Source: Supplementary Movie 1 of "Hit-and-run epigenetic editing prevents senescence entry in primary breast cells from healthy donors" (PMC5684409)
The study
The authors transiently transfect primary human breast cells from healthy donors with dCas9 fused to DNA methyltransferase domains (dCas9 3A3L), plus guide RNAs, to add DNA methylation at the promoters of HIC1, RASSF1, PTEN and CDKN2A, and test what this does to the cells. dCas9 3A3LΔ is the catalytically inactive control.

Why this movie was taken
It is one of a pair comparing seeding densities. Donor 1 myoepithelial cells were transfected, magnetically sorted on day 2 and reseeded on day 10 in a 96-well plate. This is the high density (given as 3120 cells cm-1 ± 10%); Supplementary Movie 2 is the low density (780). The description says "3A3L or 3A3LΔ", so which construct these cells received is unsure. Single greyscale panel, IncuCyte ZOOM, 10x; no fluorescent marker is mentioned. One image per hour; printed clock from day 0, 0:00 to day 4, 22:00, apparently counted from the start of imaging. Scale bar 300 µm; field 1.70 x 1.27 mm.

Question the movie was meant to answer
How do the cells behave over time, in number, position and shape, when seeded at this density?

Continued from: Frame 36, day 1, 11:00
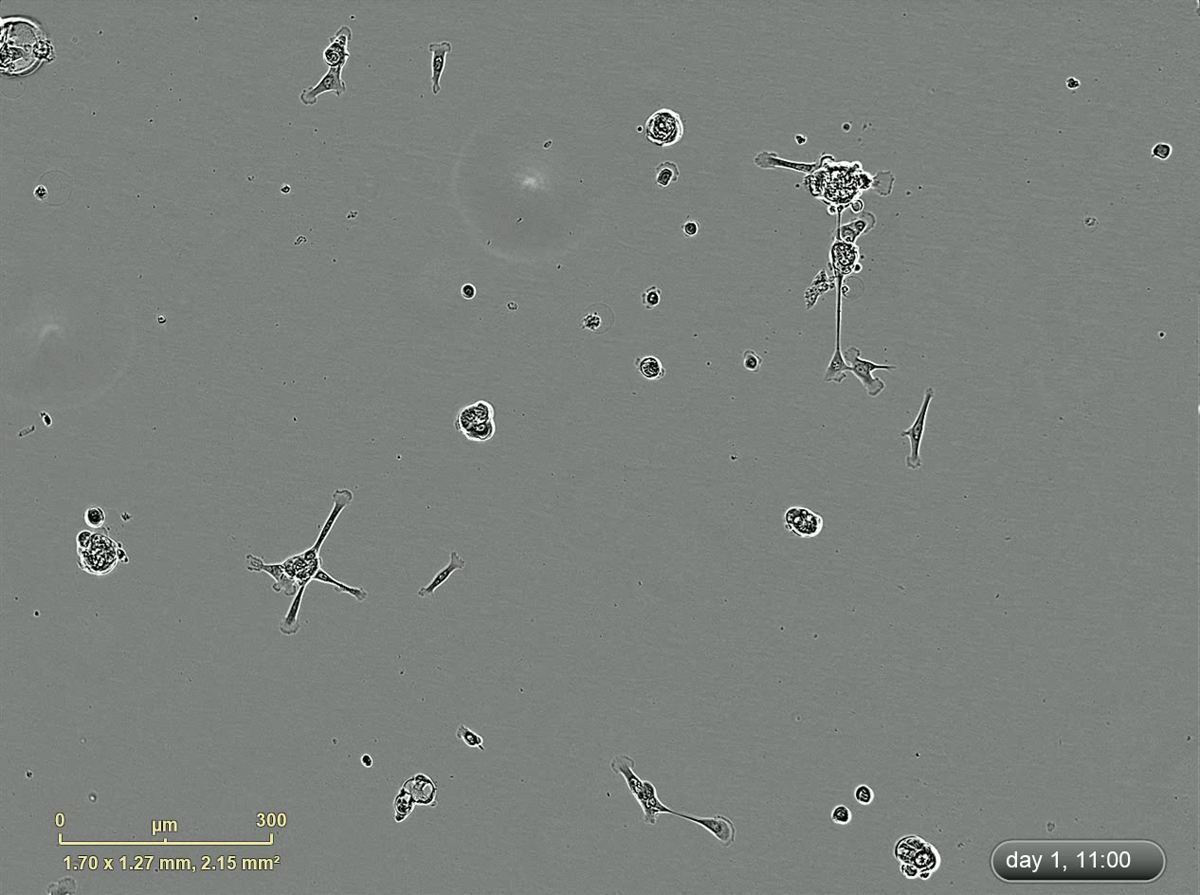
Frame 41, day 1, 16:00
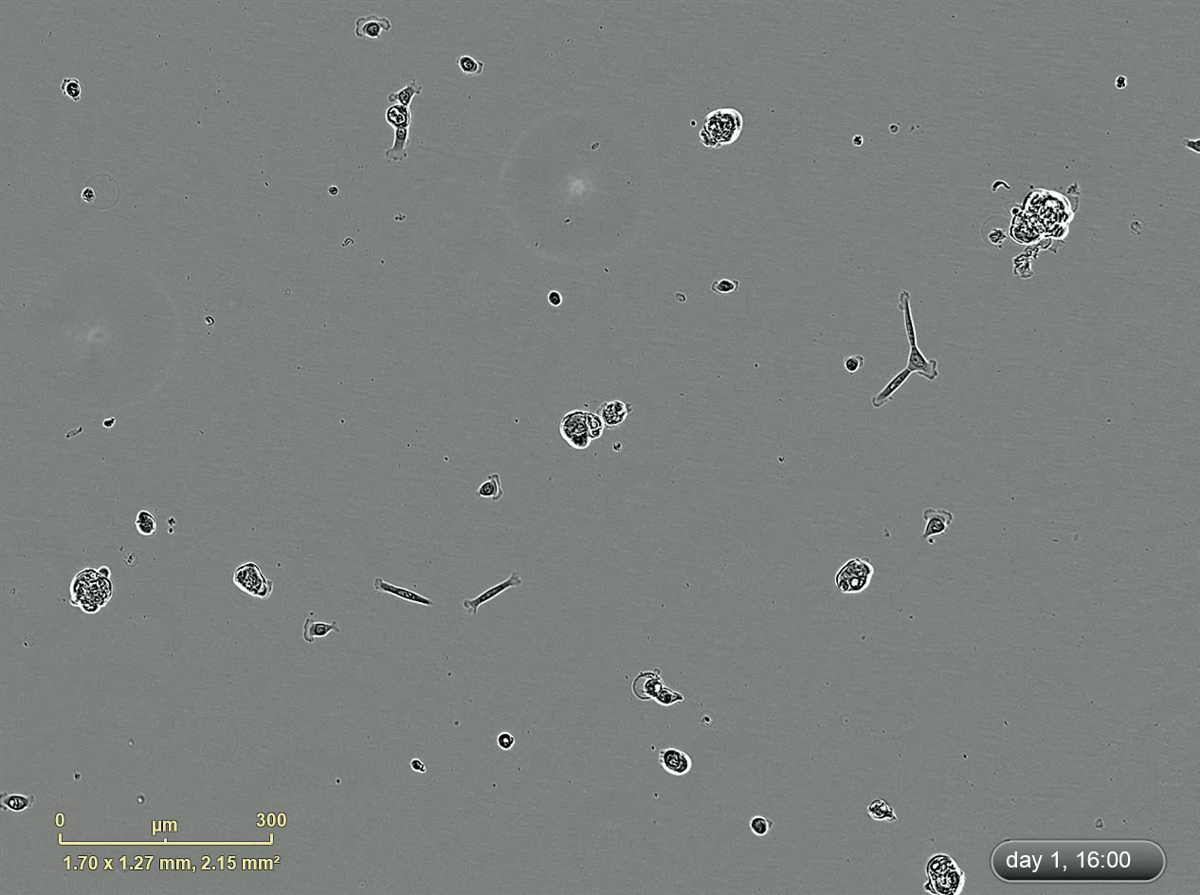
Tension now resolves by breakage: leading cells escape while the remaining cell bodies contract into compact islands. By 12:00 the partner's lower stalk has parted and the partner has closed from about 105 to 55 µm of the mass; by 16:00 they form one rounded island, so they fuse after all. The freed anchor cells persist as a three-armed chain. The mass's other arm stretches until 13:00, then disappears as the mass rounds up.

The four-armed island sheds three arms, apparently as three single cells, by 14:00. The last stays in place as a spindle while the body moves roughly 100 µm the opposite way within an hour, as expected when one side of a tensed actomyosin system loses its junction. Some arms I called withdrawn earlier may also have been cells breaking free. A chain near the lower edge likewise separates into two bodies that round up.

Elsewhere a compact island and a small cluster meet at 16:00, so gathering continues. The small dome-bearing body from the lower edge moves about 250 µm into the field with its dome intact, and the clear space in the large upper-left mass is still broad when it leaves view about 13:00, so the swelling is sustained. I see no clear division.

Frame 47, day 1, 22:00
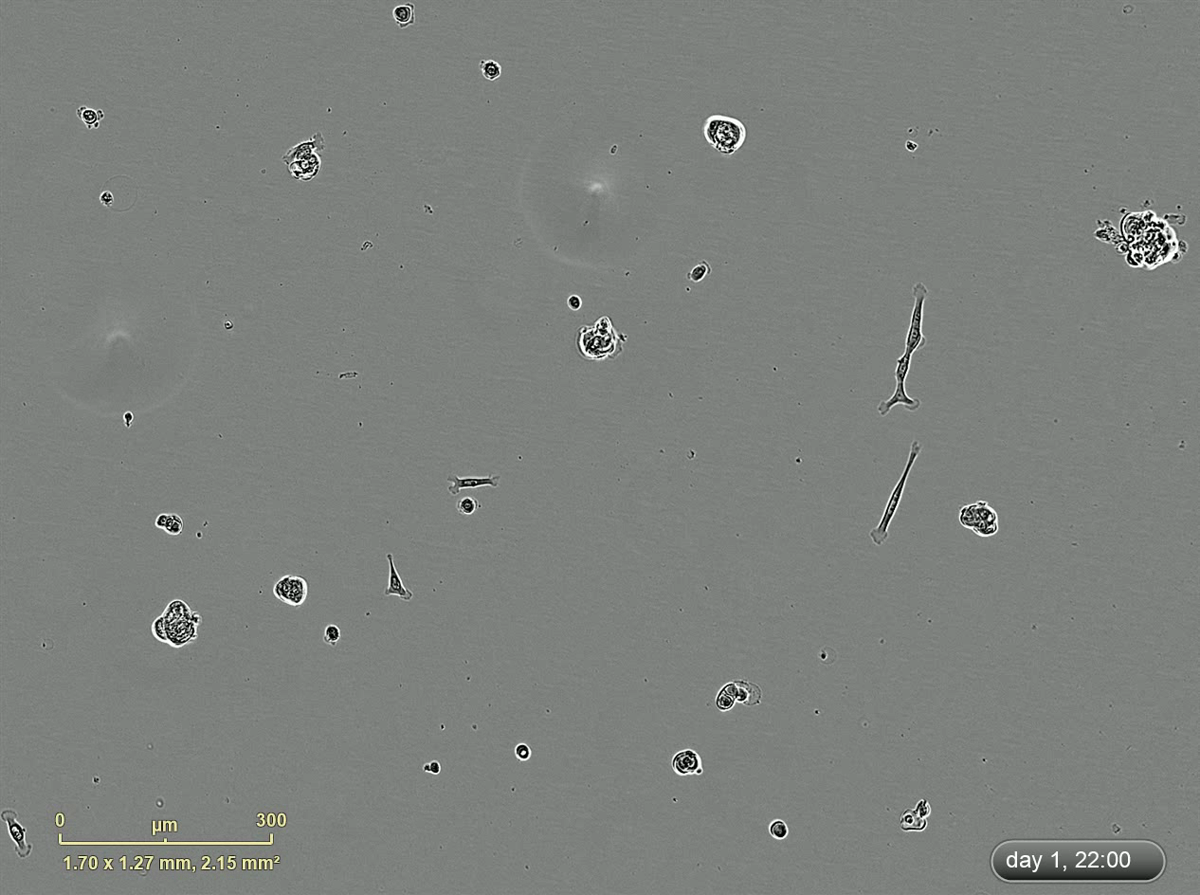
Single cells now pass through repeated stretch-and-collapse cycles that reset their direction, while joined cells pull into line or compact. The loose wedge-shaped cell below the three-armed chain draws out between two anchored tips to about 140 µm by 18:00, collapses to roughly 55 µm within an hour, then stretches to about 150 µm along a nearly perpendicular axis. Probably one adhesion fails, actomyosin contracts the cell, and new Rac-driven fronts repolarise it.

The three-armed chain loses its side arm by 18:00 and straightens. A small round neighbour touches it at 19:00 and is no longer separate by 20:00, so it probably joins; the chain's lower end then splits into two feet.

The island and small cluster that met at 16:00 keep changing relative position, perhaps rotating as a pair, and form one lobed body by 22:00. The upper chain also balls up, travelling about 160 µm. Islands without obvious arms still move 100 µm or more, so compaction does not stop migration.

In the small dome-bearing body, the dome changes between 17:00 and 18:00 from a crisp, clear wall to a faint granular shell. Its membrane has probably given way, making that cell's death likely, while its attached partners keep a sharp outline. I see no clear division.

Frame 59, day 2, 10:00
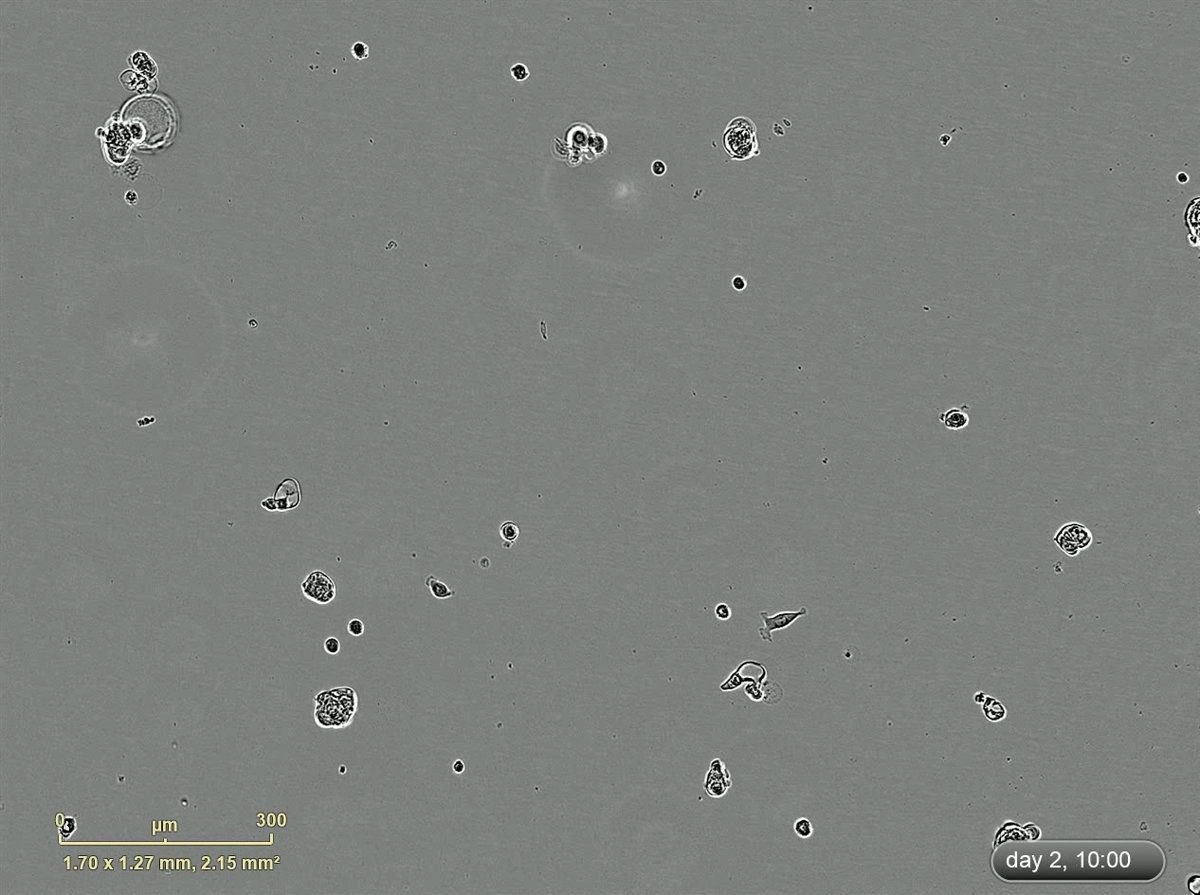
Adhesion to the substrate is weakening, and compact or round forms now outlast spread ones. The upper chain, about 190 µm long, collapses by day 2, 0:00 into a small two-lobed body near its lower feet and stays rounded for 10 h, so here contraction is not followed by respreading. The spindle below it still crawls, turning by growing a third tip and dropping an old one, but ends shorter, as does a second spindle in the left half of the field.

More cells also balloon. A small pair on the left develops a thin-walled bulb by about 2:00, and the lower group that lost its dome on day 1 raises another by 7:00–9:00 while the faint remnant of the first persists beside it. At 7:00 a clump bearing a roughly 75 µm hollow sphere drifts in at the upper left, perhaps the swollen mass that left there on day 1. Failed volume control with the membrane lifting off its cortex, hence dying cells, seems likelier than fluid-filled lumens, but no death marker is available.

Two islands travel about 200 µm in opposite directions between 6:00 and 8:00, while a smooth round cell covers similar distances. Without visible protrusions, loose drifting or rolling is probable, so I likely credited too much earlier island movement to migration. I see no clear division.

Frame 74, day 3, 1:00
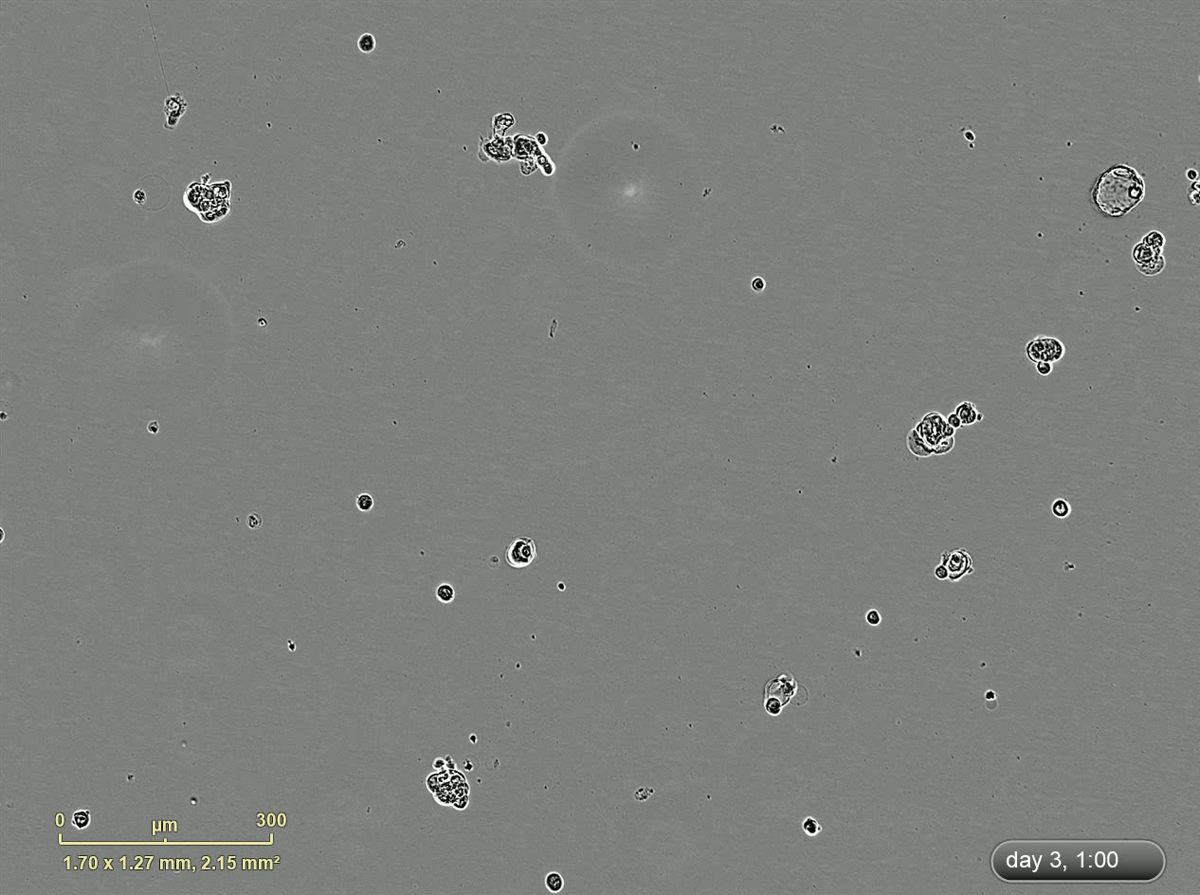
The cells have now largely lost spread attachment, and many behave as loose bodies carried about rather than crawlers. The roughly 75 µm hollow sphere separates from its clump by 14:00 and, if tracked correctly, travels about 1.2 mm in 10 h without protrusions, while several round cells scarcely move. That contrast excludes a whole-field shift; fluid drift or rolling of poorly attached bodies is likely. Its granular, intact wall leaves its nature open, since a released vesicle, a swollen cell or a hollow aggregate all fit.

The remaining spindle apparently rounds up and touches the nearby bulb-bearing group by 11:00–12:00, and no clear spindle remains there by 20:00. Spreading still occurs briefly: a round cell elongates at 12:00 but is round by 15:00, and the upper cluster loses an 18:00 foot by 20:00. Integrin adhesions are probably not stabilising.

The other bulb-bearing pair drifts into that cluster, so gathering no longer requires active pulling. Islands become knobbly, suggesting blebbing or loosening cells. A small dense cell in the lower right, left alone when its round neighbour drifts off by 19:00, extrudes small blebs at day 3, 0:00 and a pale shell an hour later, consistent with dying. I see no clear division.

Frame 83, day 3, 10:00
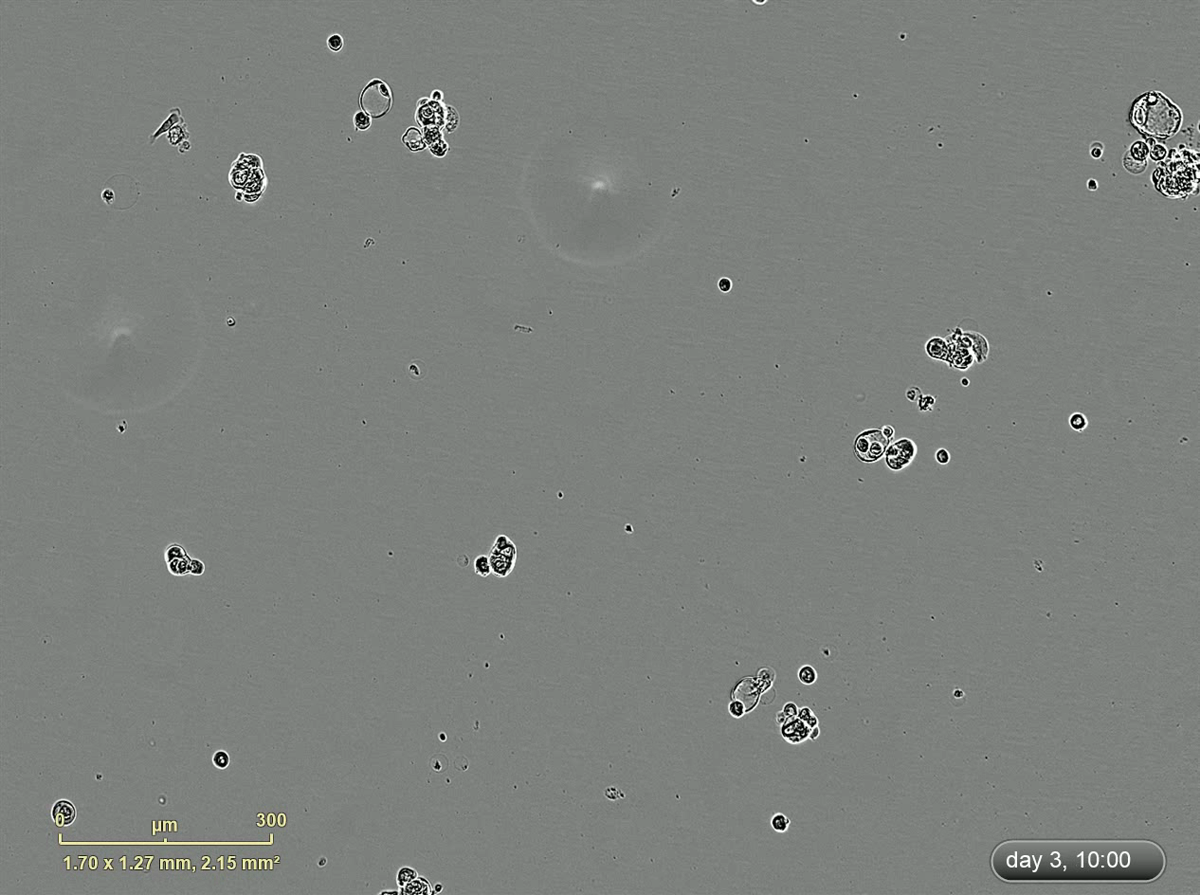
The cells remain rounded, and cell–cell stickiness now depends on which loose bodies meet. A round cell reaches the small group in the lower middle by 4:00 and stays; a second neighbour probably joins by 10:00, as residual cadherin binding would allow. Two islands farther right touch at 8:00 but lie about 175 µm apart by 10:00, so contact no longer guarantees the compaction seen on day 1.

A thin-walled bulb with one round cell enters from the upper edge and travels about 260 µm between 4:00 and 10:00, still paired. The presumed hollow sphere collects beside a cluster, where a larger island arrives. If tracked correctly, it has stayed intact for 27 h, favouring a stable vesicle or aggregate over rapid lysis.

Several round cells and a collapsed bulb group stay put, so rounding does not always mean release. A straight-edged wedge near the upper left appears to turn like a loose flake, so I do not count it as respreading. I see no clear lamella or division.

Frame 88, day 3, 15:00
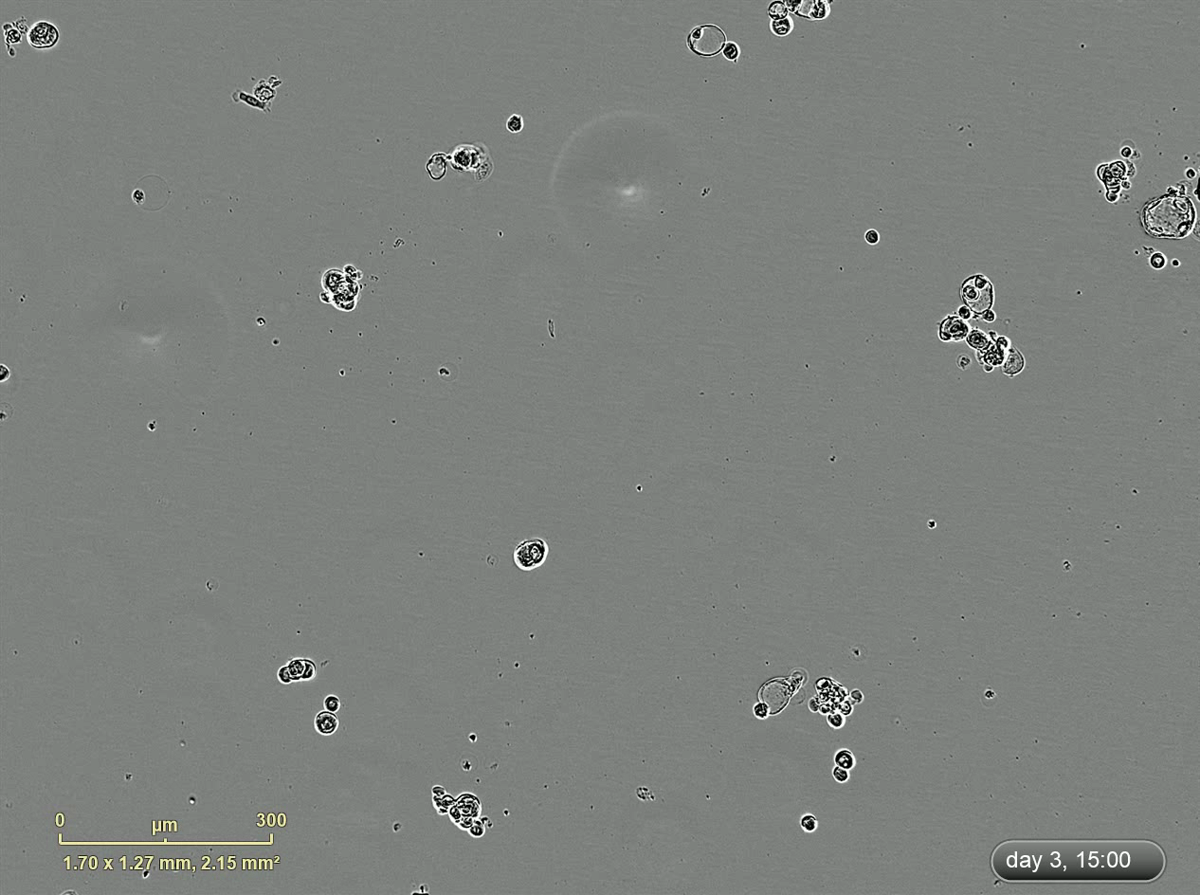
The cells remain unspread, but their contacts now have mixed outcomes: some still tighten, others loosen. The small lower-middle group that gained neighbours earlier turns from a lobed cluster into one smooth-edged body by 14:00, with two rounded profiles inside. Residual cadherin and cortical actomyosin could do this; entosis, in which one detached cell burrows into another, is possible but unproven. The two right-hand islands meet again by 12:00 and stay joined, yet only as a chain. Meanwhile the upper-left island becomes knobblier, as if junctions are failing or dying cells are blebbing.

Two long-stationary round cells both start moving after 13:00, covering roughly 180 and 250 µm in 2 h. Their shared timing favours fluid disturbance over independent crawling. A large and a small round cell close from about 235 to 25 µm apart, so this pair is not a division. Another pair, already together on entry, passes a fixed cell without binding. The presumed hollow sphere remains intact. I see no clear lamella or division.

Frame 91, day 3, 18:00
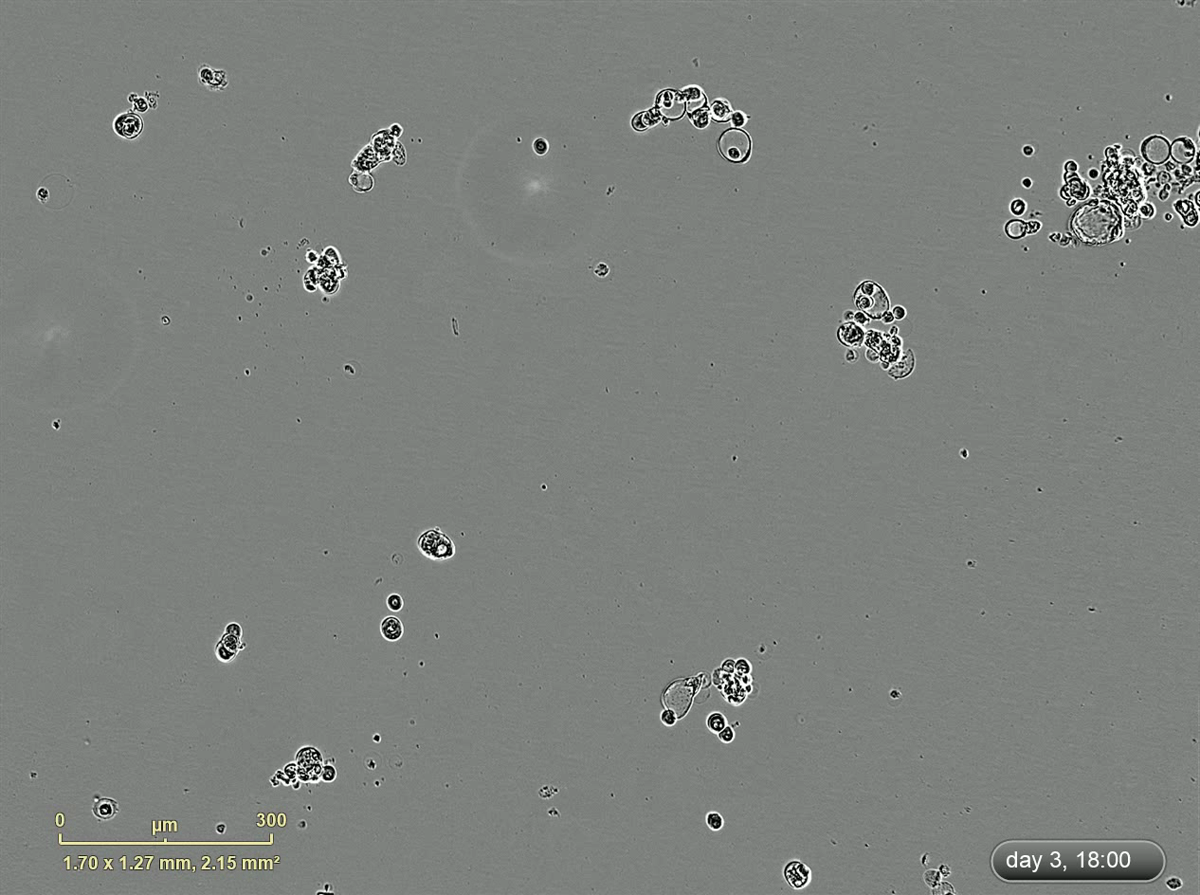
The cells remain unspread, and chance contact now builds loose strings of bodies without reliably compacting them. A round cell nearly 170 µm from the right-hand chain approaches, moves around its bulb and touches its flank by 18:00. A thin-walled bulb joins the upper-edge group by 17:00, and the whole string then drifts about 130 µm inward. Passive transport with residual cadherin or membrane adhesion would explain both, though hourly frames cannot prove a bond.

Other contacts are weak: the touching large and small round cells lie about 100 µm apart at 17:00, then about 37 µm apart at 18:00. The upper-left two-lobed group, which carries a bulb, opens into a longer chain. The lower-middle body holds its place but becomes uneven and egg-shaped, which weakens my reading of stable tightening and leaves entosis unsupported.

Near the right edge, a small island meets the large granular sphere by 17:00; the field shift at 18:00 then reveals more of that mass, so this is not growth. I see no clear lamella or division.

